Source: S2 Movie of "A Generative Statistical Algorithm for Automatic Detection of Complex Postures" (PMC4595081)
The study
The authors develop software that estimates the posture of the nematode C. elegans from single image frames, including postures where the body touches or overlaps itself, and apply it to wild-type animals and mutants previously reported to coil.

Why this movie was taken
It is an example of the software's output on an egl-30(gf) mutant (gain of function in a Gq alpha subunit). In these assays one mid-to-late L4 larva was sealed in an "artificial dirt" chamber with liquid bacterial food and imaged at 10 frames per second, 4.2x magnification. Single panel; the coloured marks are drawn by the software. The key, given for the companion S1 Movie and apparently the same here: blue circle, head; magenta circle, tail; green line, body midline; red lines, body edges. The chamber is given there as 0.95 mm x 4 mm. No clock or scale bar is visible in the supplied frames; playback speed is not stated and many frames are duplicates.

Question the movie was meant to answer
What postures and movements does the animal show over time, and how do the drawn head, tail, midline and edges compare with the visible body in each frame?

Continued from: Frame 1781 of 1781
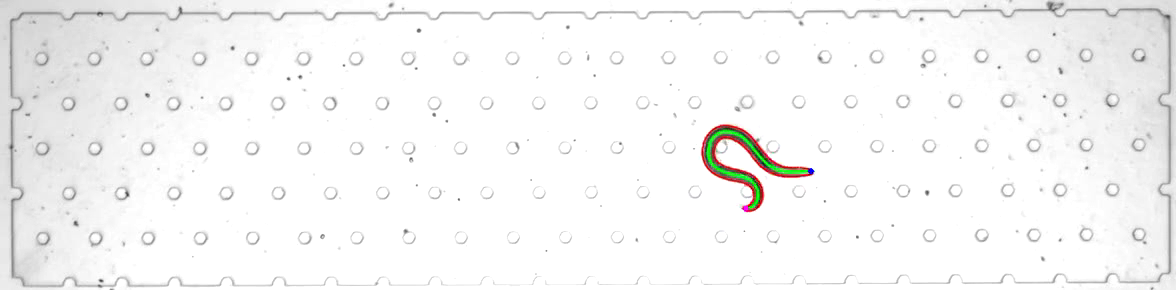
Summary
Alternating dorsal and ventral muscle contractions bend this *egl-30(gf)* L4 larva. In other work, EGL-30 (Gq) promotes acetylcholine release, which probably deepens these bends. The larva begins open (frame 1), already reverses with a posterior coil by 97 and makes an omega turn (by 285). It crawls forward through about 485, its bends nearly fixed in space while the body threads through them, so thrust is made with little slip.

After a pause it reverses with another posterior ring and turns forward by 673. A long, interrupted reversal with alternating tail rings follows, ending in a head coil (897) that it leaves forward (965), making loops on both sides (1109). A reversal (1181) leads to an omega turn (1265). An abandoned turn (1425) gives way to a reversal with two posterior rings (1553), then renewed forward crawling (1721), which appears to stall at 1781. Every coil seen to close later opens, so opposing muscle relaxation, probably GABA-assisted, still works. Elapsed time is uncertain because many frames are duplicates.

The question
The movie answers this partly. The postures are clear: open S-waves (333, 1781), tail hooks and rings (97, 611, 1526), head coils (897, 1628) and omega-like hairpins (235, 943), within five reversals separated by forward runs and turns.

The midline and edges fit the dark trunk closely in open postures and plausibly through most contacts. The ends are less reliable: the pale tail tip is repeatedly omitted (333), longer tail stretches are lost around a post or beside the trunk (790, 1181, 1582), and the head is sometimes cut short (1084, 1721). Head and tail labels swap briefly near 190, 907, 1321 and 1465, each time during a tight loop or self-contact. Near 965 the labels are right but the midline takes the wrong branch at a body crossing. Without wild-type or manually traced comparisons, neither the Gq effect nor tracking accuracy can be quantified.

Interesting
1. Coil location follows behavioural phase: posterior rings mainly with reversals (97, 611, 1526), tight head coils with turns (223, 1240). Where the body does not touch itself, peak tail curvature is about 1.5 to 2 times higher in every reversal than in forward runs, even in the 1181 reversal, which lacked a lasting ring. Gq may amplify whichever motor circuit is active, but wild-type worms might also bend more at the leading tail. Confidence is fairly high for the pattern in this animal, low for the Gq cause. Test by scoring curvature by phase in wild type and mutant, while silencing AVA or SMD/RIV.

2. Rings form on opposite sides (1020, 1060; 1465, 1510) and release. This suggests high-amplitude alternation rather than a one-sided defect. Confidence is fairly high for alternation, low for mechanism. Test with calcium imaging of dorsal and ventral muscle, with *unc-25* (GABA-deficient) doubles, and in chambers without posts.

3. Despite continual movement, the body's centre stays within about 0.65 mm along the chamber, roughly one body length, and ends about 0.04 mm from where it began. Frequent reversals and turns may cancel hyperactive locomotion; worms made loopy by active Rho in cholinergic neurons also reach food poorly (PMC6150489). Bacterial food or posts could also favour local search. Confidence is low with one animal. Test by measuring displacement and turn rate against wild type, with and without food.

